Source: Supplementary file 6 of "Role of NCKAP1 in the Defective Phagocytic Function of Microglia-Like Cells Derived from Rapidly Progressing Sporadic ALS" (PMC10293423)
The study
The authors turn blood monocytes from patients with sporadic ALS into microglia-like cells (iMGs) using GM-CSF and IL-34, and compare cells from patients with slow and rapid disease progression. They test the role of NCKAP1, a member of the WAVE complex that regulates actin filaments.

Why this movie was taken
It is one of four live movies of iMGs given latex beads (slow and rapid patients, NCKAP1 knockdown, NCKAP1 overexpression). Here the iMGs come from a rapidly progressing patient and overexpress GFP-tagged human NCKAP1 delivered by lentivirus. Red is F-actin (SiR-actin dye), blue is DAPI (DNA), and the transmitted-light (DIC) image shows the 1.1 µm beads, added before imaging. Green is not explained in the legend but is presumably NCKAP1-GFP. Single panel, DeltaVision microscope, one frame every 1.5 min; the printed clock runs from 0 to 4 h (the paper says up to 5 h). Scale bar 25 µm.

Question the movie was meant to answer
How does a rapid-progression iMG overexpressing NCKAP1 interact with the beads over time, and does it take them up?

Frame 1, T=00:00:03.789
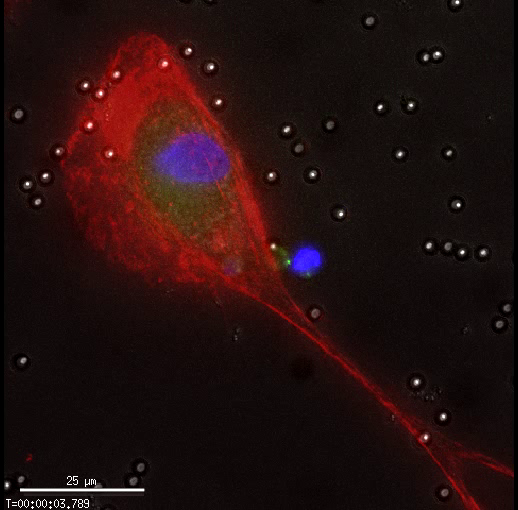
This iMG is a monocyte-derived phagocyte, polarised into a broad, actin-rich lamella on one side of the nucleus and a long, thin process on the other. SiR-actin fills the lamella densely, and along the cell's flank and the forked process it resolves into bundles, probably contractile or tension-bearing. In other cells, active Rac recruits the WAVE complex, of which NCKAP1 is a core subunit, and WAVE switches on Arp2/3 to build the branched actin that pushes out lamellipodia and helps form phagocytic cups. The experiment asks whether extra NCKAP1 lets a cell from a rapidly progressing patient capture and internalise beads.

The presumed NCKAP1-GFP is weak and diffuse around the nucleus, where the cell is thickest, with no clear enrichment at the lamellar edge. Debris beside the cell is at least as bright in the same channel, so part of this signal is probably autofluorescence and it cannot yet place NCKAP1. Several beads already lie at the lamella's margin or over it, and one sits on the process. None has an obvious actin cup, and a single projected view cannot separate beads on top of the cell from beads inside it.

A compact, intensely DAPI-positive body lies against the flank, probably a condensed nucleus from a dead cell. A fainter DAPI-positive inclusion near the base of the process may be debris engulfed earlier, but that is a guess.

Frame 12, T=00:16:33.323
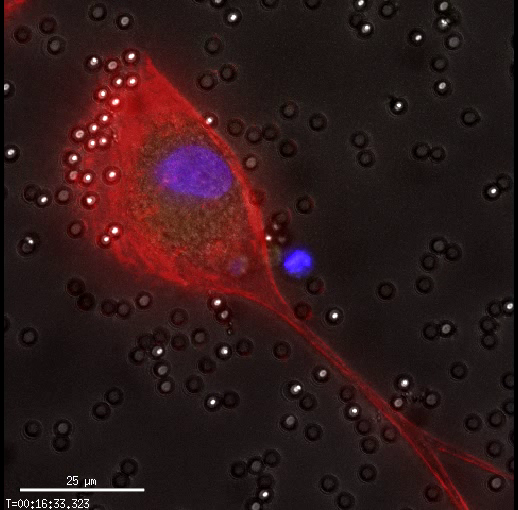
The iMG is capturing beads on its lamella and carrying them rearward, because its whole front is retracting. Measured against the glass, the rounded front withdraws about 4–5 µm into a pointed tip and the nucleus moves nearly 4 µm toward the process, so the cell body is pulling back rather than advancing. Beads along this margin roughly double to more than fifteen. From about 8 min, those on the lamella keep their arrangement while moving about 2 µm inward with it, so they are bound to the cell rather than to the glass. More beads are also settling across the dish, so the gain partly reflects supply, though the lamella holds a denser group than the glass beside it. None has reached the perinuclear region and no actin cup is resolved, so this shows capture, not proven uptake.

The ruffled margin nearer the process also retracts as its F-actin forms parallel bundles by 9 min, which suggests contraction is outpacing Arp2/3-driven protrusion there. Short actin rods near the nucleus appear at 6–10 min, then fade. The presumed NCKAP1-GFP loses nearly half its perinuclear signal without moving to the beads, probably through bleaching.

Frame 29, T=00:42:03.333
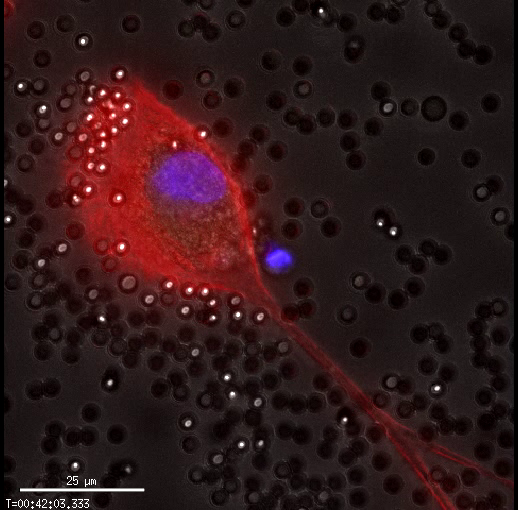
The iMG keeps drawing its bead-loaded lamella rearward, so captured beads approach the cell body together. Against the glass, front beads move about 5 µm inward (roughly 0.2 µm/min), the tip retracts by a similar 5 µm and the nucleus moves only about 1 µm. Shared motion fits beads bound to a contracting lamella. In fibroblasts NCKAP1 is needed to drive rearward actin flow from the leading edge (PMC7407199), but particles riding such flow in HeLa cells travel about 2 µm/min (PMC2518865), so slow contraction is the likelier driver here.

One bead now lies beside the nucleus. It appears there at 36 min, within one 1.5-min interval and with no bead on a path from the margin just before, so it probably landed on the cell's upper surface rather than being carried in after uptake. It then stays as the cell shifts slightly.

The front cluster becomes more crowded, while other beads line the margin near the base of the process and many more settle on the glass. Over that lower margin at 30–34 min, a bead lies several micrometres away from one frame to the next and is then gone. This is a loose bead, or several in succession, so the bright halo around it is better explained by motion between exposures than by an actin cup. The presumed NCKAP1-GFP still shows no enrichment at beads.

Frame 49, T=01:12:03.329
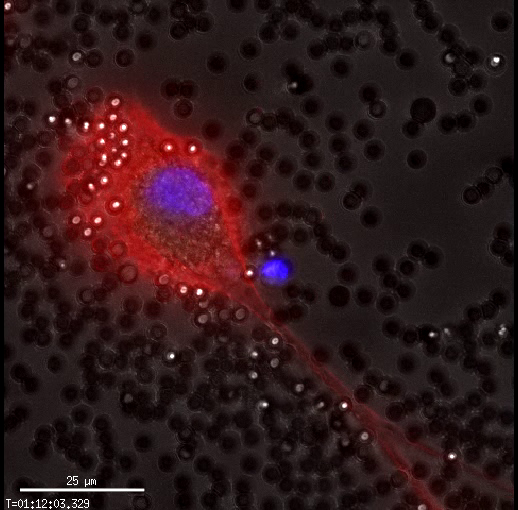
The iMG is compacting while holding its beads, so capture persists but uptake stays unproven. Against the glass, the front draws back by roughly 4 µm, the nucleus shifts about 2 µm toward the process and its projected area falls by about 15% while its proportions stay the same. The F-actin bundle along the upper flank broadens and moves inward, but a narrow bundle persists beside the process base, and the process dims. Together these suggest a flattened cell contracting and becoming thicker, although focus drift or SiR-actin bleaching could contribute.

The front cluster largely keeps its arrangement and moves about 4 µm inward with the lamella, as expected for beads held by the cell. Few new beads clearly join it, despite continued settling on the glass. The bead beside the nucleus keeps its place while the nucleus slides about 2 µm farther from the front, and by about 61 min it looks much like its neighbour on the flank. Without inward transport, its case for uptake is no stronger.

Another bead appears over the base of the process at 57 min, shifts about 2 µm outward to the flank within the next few minutes and stays there. This fits a bead landing and sliding on the surface better than ingestion. The presumed NCKAP1-GFP still shows no bead enrichment.

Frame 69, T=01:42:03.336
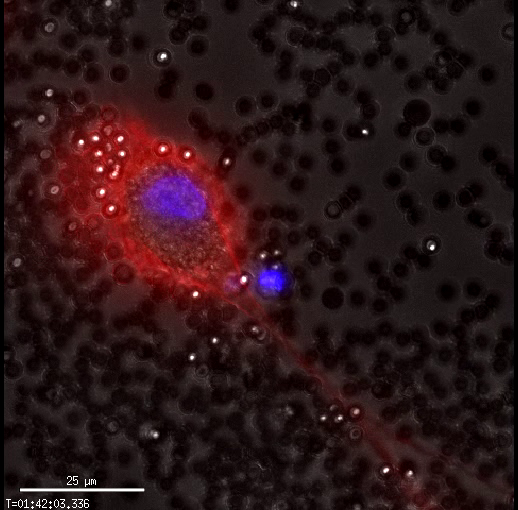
The iMG now keeps a stable inner set of beads while its outer margin retracts, and uptake is still not shown. The front withdraws by roughly another 2–3 µm relative to the settled beads, and the inner cluster moves about 2 µm toward the nucleus with its arrangement largely kept. That fits beads attached to retracting lamella, on or inside it, rather than phagosomes transported one by one. The bead beside the nucleus barely moves.

Capture at the edge looks reversible: the outermost front beads are gone by about 1:16, and others along the thinning, actin-poor left margin come and go until few remain by 1:42. They may detach or sink out of focus. A new bead at the upper flank stays from about 1:16, without a visible actin cup.

The narrow F-actin bundle along the lower flank persists, so this side probably remains under tension. The faint DAPI-positive body beside the process base becomes clearer and rounder, consistent with engulfed or attached debris.

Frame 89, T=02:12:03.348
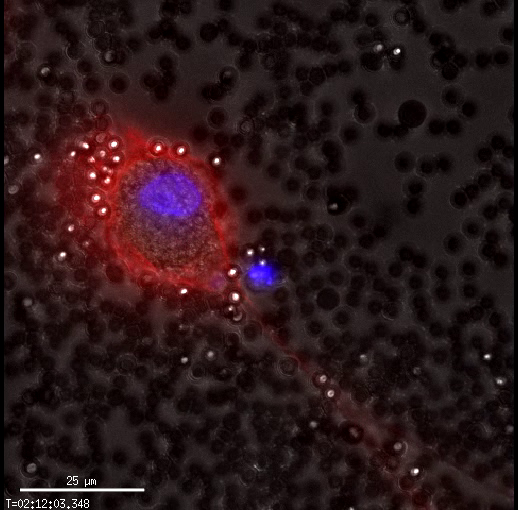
The iMG is now drawing in its rear as well as its front, and beads on the process move toward the cell body with it. Measured against the settled beads, the process base, the attached bead and the DAPI-positive inclusion move about 2 µm toward the nucleus. The condensed nucleus follows partway, so it is probably tethered. The cell body becomes more oval, F-actin concentrates into a rim around the granular cytoplasm, and the process dims, all suggesting cortical contraction with weakening rear adhesion.

Two beads on the process advance gradually by about 5–6 µm toward the cell body, farther than its base does, while a third farther out moves about 3 µm. At roughly 0.2 µm/min, they are much slower than motor-driven phagosomes usually are, and about ten times slower than particles riding retrograde actin flow along HeLa cell protrusions (PMC2518865). Shortening of the process, or an unusually slow cortical flow, therefore explains them best. Another bead joins at the process base by about 2:07.

The front cluster packs closer together but stays outside the granular perinuclear zone. Without visible actin cups or bead enrichment of the presumed NCKAP1-GFP, this shows retention and gathering, not proven uptake.

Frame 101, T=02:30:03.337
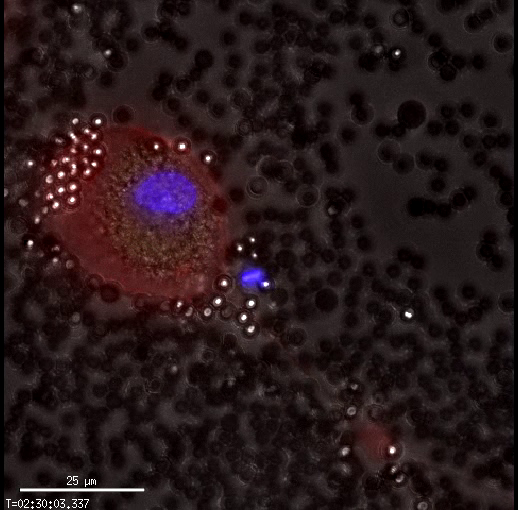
The iMG abruptly loses its organised F-actin cortex and becomes a smooth, broad body, probably by passive swelling rather than renewed crawling. From about 2:22 the actin rim weakens, and by 2:30 it is replaced by dim, diffuse SiR-actin with no ruffled edge. This is too sudden for gradual bleaching. The long process thins, loses its visible connection by about 2:27–2:30 and leaves a rounded, actin-positive remnant, so it probably severed. Injury, phototoxicity or early lytic death could explain this, but the nucleus has not condensed and membrane integrity is untested.

The front beads now move outward by roughly 3–4 µm, staying packed along the expanding margin as more beads join them or are lifted into focus. This reverses their earlier inward drift and suggests that most were attached outside the cell rather than engulfed. The bead beside the nucleus barely moves and remains ambiguous. Beads also gather near the former process base. The cell has captured many beads, but uptake is still not shown, and later bead contacts may no longer reflect active phagocytosis.

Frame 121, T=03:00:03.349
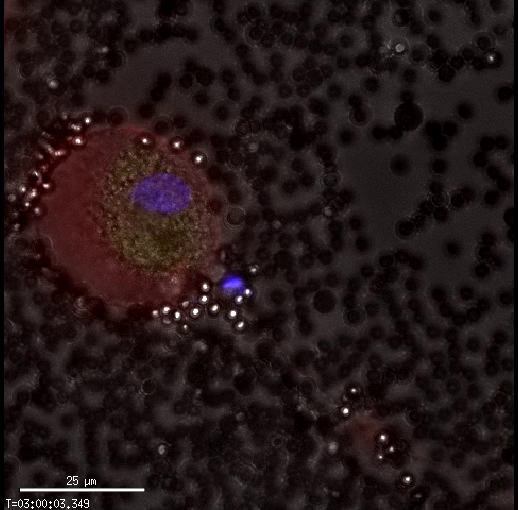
The iMG finishes swelling early in this half hour, and most of its captured beads end up pushed to its rim rather than drawn inside. Its smooth, ruffle-free front expands by only about another 2 µm, nearly all of it by 2:36, and then holds. The granular cytoplasm compacts around the nucleus and leaves a wide, organelle-poor zone of diffuse SiR-actin. This separation fits ballooning after loss of cortical support, probably early lytic injury. The nuclear DAPI signal falls steadily from the collapse onward, to about half by 3:00, while the nucleus's projected area shrinks by about a fifth. The neighbouring condensed nucleus dims far less over the same time, which favours a chromatin or dye-retention change over simple bleaching; membrane rupture is untested.

The front cluster collapses into a narrow marginal band by about 2:45, strengthening the case that these beads were outside. The long-ambiguous bead near the nucleus also shifts roughly 2 µm to the upper margin, weakening its case for uptake. Beads near the former process base gather in an arc as the condensed nucleus moves 3–4 µm toward the cell, suggesting residual tethers. The severed remnant loses actin signal. The presumed NCKAP1-GFP stays in the granular zone, where autofluorescence may contribute, without bead enrichment.

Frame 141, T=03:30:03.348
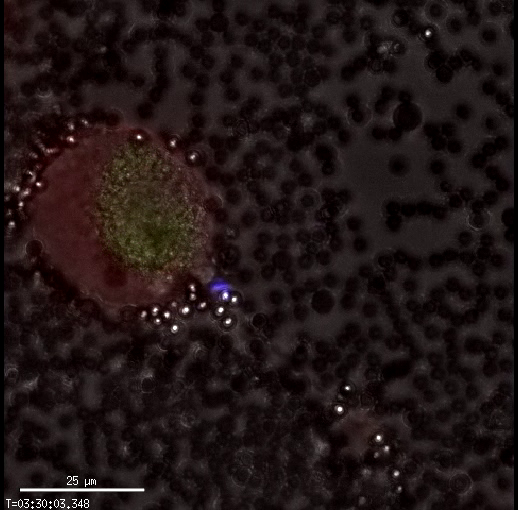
The iMG now looks dead or dying: its nucleus loses the rest of its DAPI signal while its bead-coated body stays almost still. The fade is smooth rather than abrupt: the already weakened signal roughly halves again by 3:06, is only a faint patchy trace by 3:10 and is then gone, with granular cytoplasm visible across the former nuclear area. The neighbouring condensed nucleus stays visible for much longer, so uniform bleaching is a poor explanation. Necrotic karyolysis (DNA breakdown or loss) or loss of the dye from a permeable nucleus is likely. Membrane rupture remains untested.

Swelling has stopped, and SiR-actin stays diffuse and dims, without ruffles or cups. The marginal beads keep their arrangement, so they are probably held by passive adhesion, and a bead that touches the upper flank at 3:15 is gone by the next frame. The lower bead arc and condensed nucleus creep only about 2 µm further, probably through residual tethers. Uptake is still not shown, and bead contacts now say little about NCKAP1-driven phagocytosis.

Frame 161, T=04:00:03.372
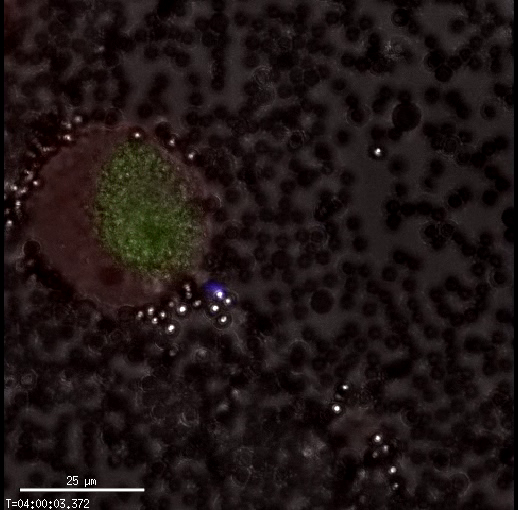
The iMG stays an inert, swollen remnant, with no sign of recovery or delayed uptake. Its outline and the boundary of its granular zone barely change, no DAPI signal returns to its nucleus, and it forms no ruffles or cups. SiR-actin stays diffuse and dims steadily, by nearly a third over the half hour, which could reflect actin loss, dye loss or bleaching.

The GFP-channel signal of the granular zone rises steadily at the same time, by nearly half above background. A dead cell is unlikely to be making new NCKAP1-GFP, so autofluorescence from degenerating cytoplasm is a likelier source; the rise is in the channel itself, although the fading SiR-actin makes it look larger.

The marginal beads and lower arc keep their arrangement, while a bead beside the upper flank at about 3:55 is gone by 4:00, again fitting passive contact. Overall, this cell captured and gathered many beads before its collapse at about 2:24–2:30, but the movie never clearly shows internalisation. One dying cell also cannot reveal whether NCKAP1 helped capture or contributed to death.

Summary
A phagocyte uses Rac, WAVE and Arp2/3 to build the branched actin behind lamellipodia and phagocytic cups, as known from other cells. This iMG begins with an actin-rich lamella and a long process, with several beads already touching it. By 0:16 its front holds more than fifteen beads, and by 0:42 a crowded cluster, although heavy settling on the glass adds to supply. From the first minutes to 2:12 the front retracts toward the cell body, fastest in the first 40 min, and carries the beads with it: about 2 µm by 0:16, 5 µm more by 0:42, 4 µm more by 1:12, then 2 and 1 µm per half hour. The rear draws in late and F-actin concentrates into a cortical rim.

Between about 2:22 and 2:30 the rim gives way to diffuse SiR-actin, the body balloons and the process apparently severs. Cluster beads then end up along the expanding margin. Nuclear DAPI fades smoothly from the collapse and is gone soon after 3:10. The remnant stays inert to 4:00, so lytic death is likely.

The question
The movie answers this partly. It shows interaction: the iMG captures beads at its front from the first minutes, holds them for over two hours and carries them rearward as it contracts (0:08–2:12). It does not show uptake. No actin cup persists around a bead, and no bead is followed from margin to perinuclear cytoplasm. The best candidate, beside the nucleus at 0:42, appeared there suddenly at 0:36 and later lies at the upper margin (3:00), and the front cluster's move to the rim (2:30–3:00) argues that most beads stayed outside. A few internalised beads cannot be excluded in one projected view. After about 2:22 the cell is failing. In the companion movies, an untransduced iMG from a rapid patient holds few beads and collapses at about 1:25, while an untransduced iMG from a slow patient gathers bead clusters and survives to 4:00. The overexpressing cell therefore looks closer to the slow-patient cell while it lives, but one cell per condition cannot show an NCKAP1 effect.

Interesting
1. The cortex fails within minutes and the nucleus then loses DAPI, while a neighbouring condensed nucleus fades far less. Much the same collapse to dim or diffuse F-actin with loss of DAPI occurs in the untransduced rapid-patient iMG and in the slow-patient NCKAP1-knockdown iMG (at about 2 h), so NCKAP1 overexpression is not needed for it; light dose, dyes or bead load are shared candidates. I am fairly confident of death, not of its cause. Propidium iodide or LDH release, necroptosis and pyroptosis inhibitors, and controls with less light, less dye or fewer beads would test it.

2. Beads are drawn toward the cell body at about 0.2 µm/min, first with the lamella and later along the process, where two advance 5–6 µm by 2:12, farther than its base moves. This is about tenfold slower than particles riding retrograde actin flow in HeLa cells (PMC2518865), so contraction of the lamella and process is likelier; moderate confidence. NCKAP1 is needed for such flow in other cells (PMC7407199). Blebbistatin or CK-666, actin speckle tracking and inside–outside bead staining would separate these.

3. The presumed NCKAP1-GFP stays perinuclear, never enriches at the lamellar edge or beads, is matched by debris at the start and rises after death. The knockdown iMG likewise starts with a granular signal in this channel that vanishes within minutes and returns long after its collapse. Much of it may therefore be autofluorescence, unless the knockdown vector also carries GFP; moderate confidence. Untransduced cells in the same channel, spectral unmixing, anti-GFP staining and co-precipitation with WAVE subunits would tell.

